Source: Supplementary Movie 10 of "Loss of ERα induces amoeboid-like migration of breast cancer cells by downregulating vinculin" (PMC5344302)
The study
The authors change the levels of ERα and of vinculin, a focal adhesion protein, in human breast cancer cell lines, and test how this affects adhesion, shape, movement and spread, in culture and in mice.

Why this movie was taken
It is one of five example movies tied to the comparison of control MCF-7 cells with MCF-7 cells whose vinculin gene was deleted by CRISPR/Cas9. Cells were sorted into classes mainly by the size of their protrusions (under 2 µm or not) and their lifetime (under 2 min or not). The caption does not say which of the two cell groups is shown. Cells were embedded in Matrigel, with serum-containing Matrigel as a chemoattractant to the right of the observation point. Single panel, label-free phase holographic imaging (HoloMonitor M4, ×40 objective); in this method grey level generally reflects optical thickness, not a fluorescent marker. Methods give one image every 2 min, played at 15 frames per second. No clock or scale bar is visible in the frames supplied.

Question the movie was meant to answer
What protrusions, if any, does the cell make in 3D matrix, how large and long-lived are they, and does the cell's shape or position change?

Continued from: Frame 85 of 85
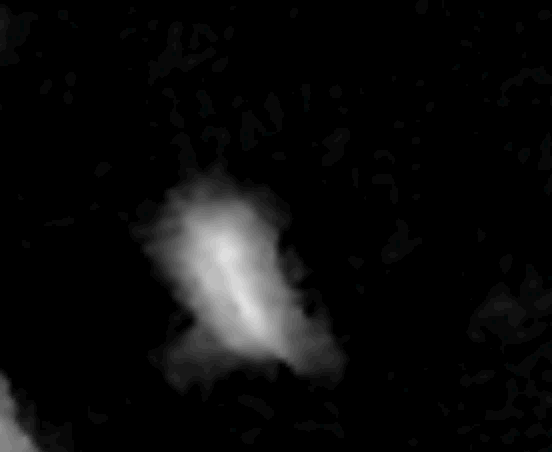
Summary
MCF-7 cells in Matrigel extend their edges by actin growth or blebbing. Migration generally requires integrin-based grip, with talin and vinculin transmitting myosin's pull. Here actin, adhesions and force are inferred, not labelled.

The cell begins compact, with blunt corners that come and go over the first 40 minutes. A serum-facing lobe appears at about 50 minutes and is gone by 56. A thin cap facing the neighbouring body lasts roughly 16 minutes (about 50 to 66). At about 78 minutes the view jumps, the old neighbour is lost and the cell shifts briefly. From about 80 minutes it lies mostly diagonally, and a lobe on a thin neck, splayed away from serum, persists to the end (about 88 minutes). A serum-side arm forms at about 104 to 108 minutes and persists about 60 minutes, shortening late. The neighbour-facing end keeps extending and retracting. Apparent migration steps at about 70 and 98 minutes do not hold. Focus probably explains the sharp interior ridges in a few blurred frames (58, 74, 82, 83, 85), but not the thickening at about 74 minutes, when a nearby particle stays sharp; contraction and cytoplasmic flow remain guesses.

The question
Partly answered. The cell makes blunt lobes, thin caps and tapered arms toward and away from serum. Several outlast 2 minutes: the serum-facing lobe (frames 26 to 27, a remnant at 28), the splayed lobe (about 41 to 85) and the serum-side arm (about 55 to 85). This movie has no scale bar, but companion movies with the same frame size do; if their scale applies, the cell starts about 40 by 28 µm and its larger lobes reach roughly 5 to 12 µm, well over 2 µm. The longest points away from serum at frame 53. Events under 2 minutes cannot be timed at this sampling. Shape clearly changes from a compact body to an elongated one with arms (frames 1, 41, 60, 85). Relative to the particle, the bulk does not approach serum. It ends about a quarter of a cell width farther away, an offset built up gradually by about frame 47 and then roughly held, but the particle may move too. Companion captions name four other behaviours in this series, leaving "unstable pseudopod" (large, brief protrusions) as the probable class; the early lobe fits, the hour-long arms fit less well. Vinculin status cannot be inferred.

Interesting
Protrusion lifetimes appear to lengthen: most clear early extensions last under about 20 minutes, while two late ones last about an hour or more. The outline also becomes more indented at about frame 40 and stays so. The cell could be maturing its adhesions or softening nearby matrix, but the change coincides with the jump in view, so a roll, a disturbance or a new focal depth could have exposed thin lobes. Confidence is low. Actin and paxillin imaging with focal stacks in many control and vinculin-deleted cells would test this.

The two durable arms splay to opposite sides of the far end, without visible migration. They may pull against each other or barely grip. Confidence is moderate for the geometry, low for the mechanics. Embedded beads for traction measurement, plus laser cutting of one arm, would distinguish these: recoil would indicate tension. Beads would also test how firmly the gel holds the cell, since a faint body drifts about two cell lengths past it between frames 67 and 84, suggesting loose or fluid space nearby.

A small, optically thin patch appears at frames 67 to 73 and again from about 79 to 84. It could be a fluid-filled vacuole, perhaps from macropinocytosis, or a focus effect. Confidence is low. Fluorescent dextran uptake, a nuclear dye and focal stacks would test it.

